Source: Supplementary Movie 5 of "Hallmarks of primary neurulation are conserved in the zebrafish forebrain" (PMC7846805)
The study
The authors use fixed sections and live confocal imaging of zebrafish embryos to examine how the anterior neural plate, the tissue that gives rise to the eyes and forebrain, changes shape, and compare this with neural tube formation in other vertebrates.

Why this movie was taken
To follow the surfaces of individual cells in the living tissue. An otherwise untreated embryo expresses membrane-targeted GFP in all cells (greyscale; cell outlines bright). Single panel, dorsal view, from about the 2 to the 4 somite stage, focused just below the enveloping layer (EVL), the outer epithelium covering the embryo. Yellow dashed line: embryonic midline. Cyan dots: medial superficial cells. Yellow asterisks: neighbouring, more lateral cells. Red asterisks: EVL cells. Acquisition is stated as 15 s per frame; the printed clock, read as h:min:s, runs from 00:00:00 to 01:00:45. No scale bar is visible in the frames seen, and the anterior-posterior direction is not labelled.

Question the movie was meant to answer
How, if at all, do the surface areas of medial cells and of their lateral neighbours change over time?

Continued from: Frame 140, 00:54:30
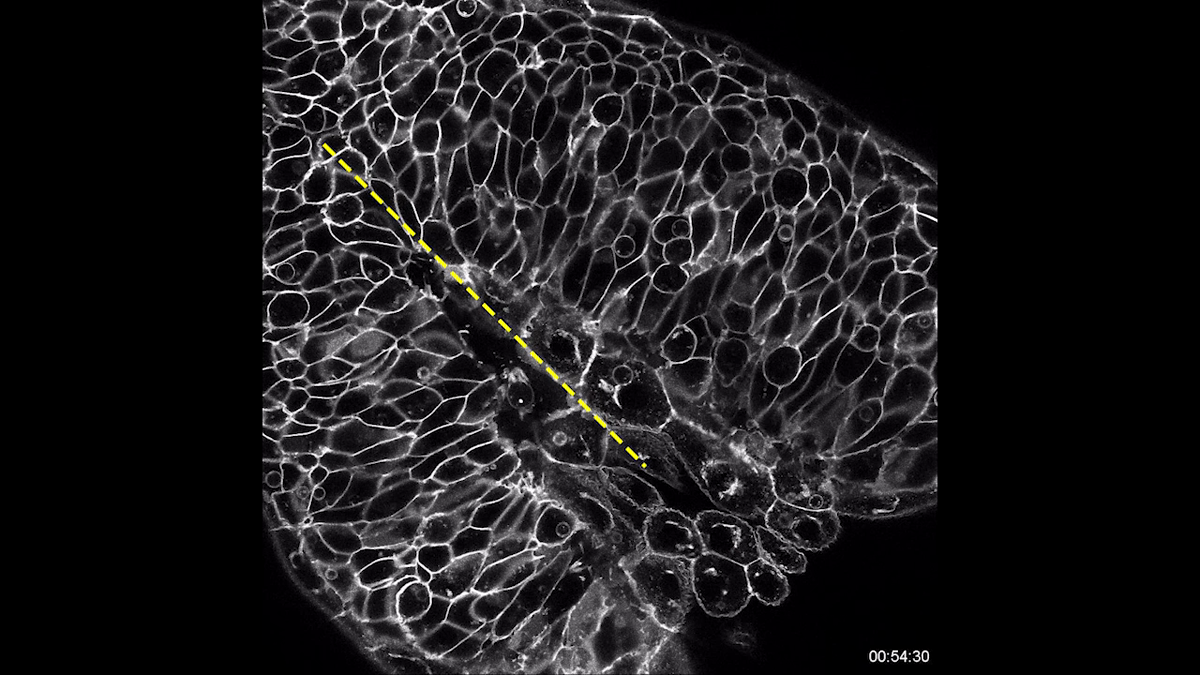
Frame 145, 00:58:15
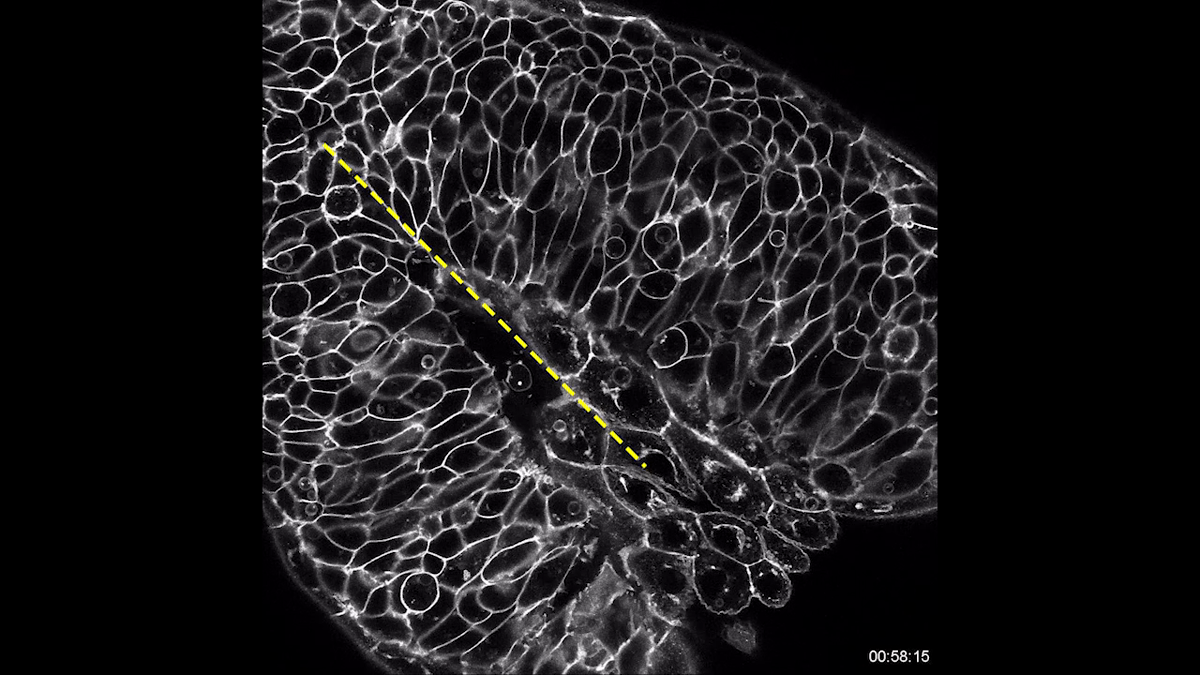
The bright cell in the cleft stops its bleb cycling, at least in this plane, and drifts back. Its rear cap of membrane is mostly gone by 56:00, leaving a thin, closed contour that slides back by about half its own length, and the front projection I suggested might be the next protrusion does not develop. The rear membrane may have been drawn into the body, or the cell may have rotated. Drift without blebs suggests passive movement as the cleft changes shape; arrested migration and a dying cell both remain possible.

The plate still converges, with lateral landmarks on both sides coming about 6 to 8 percent closer to the midline. Beside the ragged fringe, slender neural cells still taper medially. Their rounded neighbour becomes hazier and more angular, weakening its value against constriction. EVL outlines reshape as well, so depth could explain this, and no medial cell is dotted.

On the cleft side, a lateral crisp circle stays round, consistent with mitosis. Far laterally across the midline, a round cell with ragged, bright membrane appears by 56:45 and persists, perhaps blebbing in mitosis or death.

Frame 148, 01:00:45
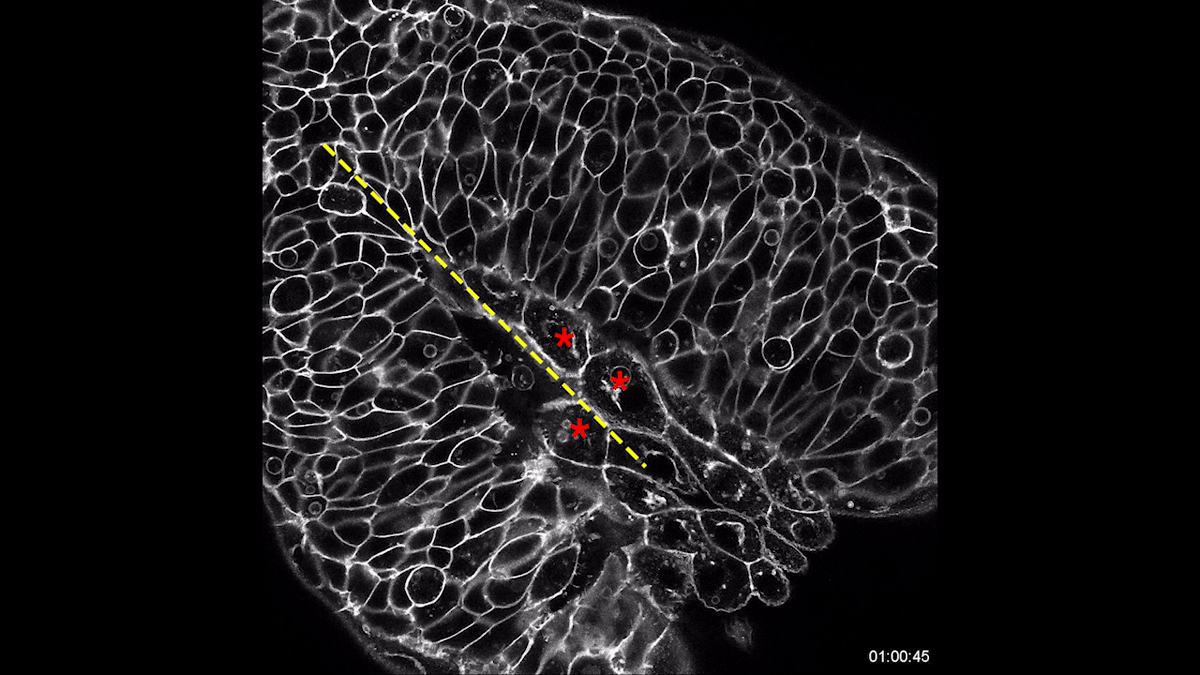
The marked EVL cells now occupy more of the midline section, confirming that the large, textured cells there belong to the outer epithelium. By 59:00 their borders sharpen and the dark cleft beside them narrows. Neural cells closing in beneath the EVL could do this, but so could a shallower section, since EVL membrane also enters the plane.

On the cleft side, slender neural cells taper toward a membrane tuft that is brighter by 59:00 and persists. Gathered surface membrane at contracted medial ends would look like this, but other cells along the cleft end bluntly with fine projections, so constriction is not uniform. The formerly bright cell in the cleft remains a faint, nearly stationary contour.

Near the far end of the midline, a large round cell becomes oval, possibly in anaphase. Across the midline, the cell I suggested was blebbing now has a smoother outline, favouring mitosis over death. Lateral landmarks still edge inward. No medial cell is dotted, so the case for medial surface reduction rests on cells followed individually before about 23:45, with their neighbours narrowing afterwards.

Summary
The anterior neural plate narrows steadily as both halves converge on the midline and its cells keep dividing. Lateral tissue comes about 4 to 7 percent closer in every few minutes, without a pause. At 00:00:00 the plate is a continuous sheet at this depth, with some wedge-shaped medial profiles at a bright membrane focus. Medial cells lose their surfaces first, and by 23:45 the followed cluster has closed to a knot of membranes. Former neighbours then narrow in turn, especially from about 32:00 to 39:30.

Later, cells flanking the midline are elongated toward it. From about 42:30 a cleft separates neural cells from EVL, and by 01:00:45 EVL cells lie between the two neural halves. A deeper section alone should not put outer cells there, so the plate has probably formed a midline groove. Zebrafish forebrain studies describe such a groove, with myosin-rich, constricting midline cells (PMC10659374). Myosin and forces were not imaged here.

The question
Medial surfaces shrink clearly, and not smoothly. The cell that keeps its dot dips until 05:15, recovers to slightly above its starting size by 08:15 to 09:00, then falls to little more than half its starting profile by 17:15. Without its dot it is still traceable, and it narrows to a sliver between 18:30 and 23:45. Wedge-shaped cells beside it vanish earlier, by about 06:00 to 09:45. The dip and recovery suggest pulses, but frames 15 to 45 s apart cannot resolve fast oscillations.

Neighbours behave differently at first, and differently from one another. While starred, the innermost enlarges by about two fifths, another keeps its area, and the most lateral loses about half by 22:30. After the stars go, the two smaller ones become slivers by about 30:00, and the innermost shrinks after 32:00. This supports medial-first reduction that later spreads outward. Haze around several shrinking cells means that sinking or a change of depth could contribute. Apical areas from depth-corrected stacks would settle this.

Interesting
EVL cells occupy the midline between the neural halves by 01:00:45. The EVL may follow the groove passively, be pulled by adhesion, or push inward. I am fairly sure of the arrangement, but not the cause. Cross-sectional imaging, with laser cuts or local EVL removal, would test these.

A bright cell in the cleft moves about one body length behind a bleb by 45:30, then blebs from the opposite end and returns part of the way by 51:30, and finally drifts without blebs. The reversal argues against guided migration. Zebrafish progenitors can switch to bleb-driven motility when contractility rises (PMC4328143), but a dying cell squeezed between layers would also fit. Lineage labelling, a death reporter and myosin inhibition would help.

Cells round and divide during convergence, including ones that split by 02:00, 21:45, 27:00, 45:30 and 47:45. Not every round cell divides. Division could loosen the tissue and ease rearrangement, or simply coincide with it. Its mechanical role is a guess. Blocking mitosis while tracking convergence and neighbour exchange would test it.

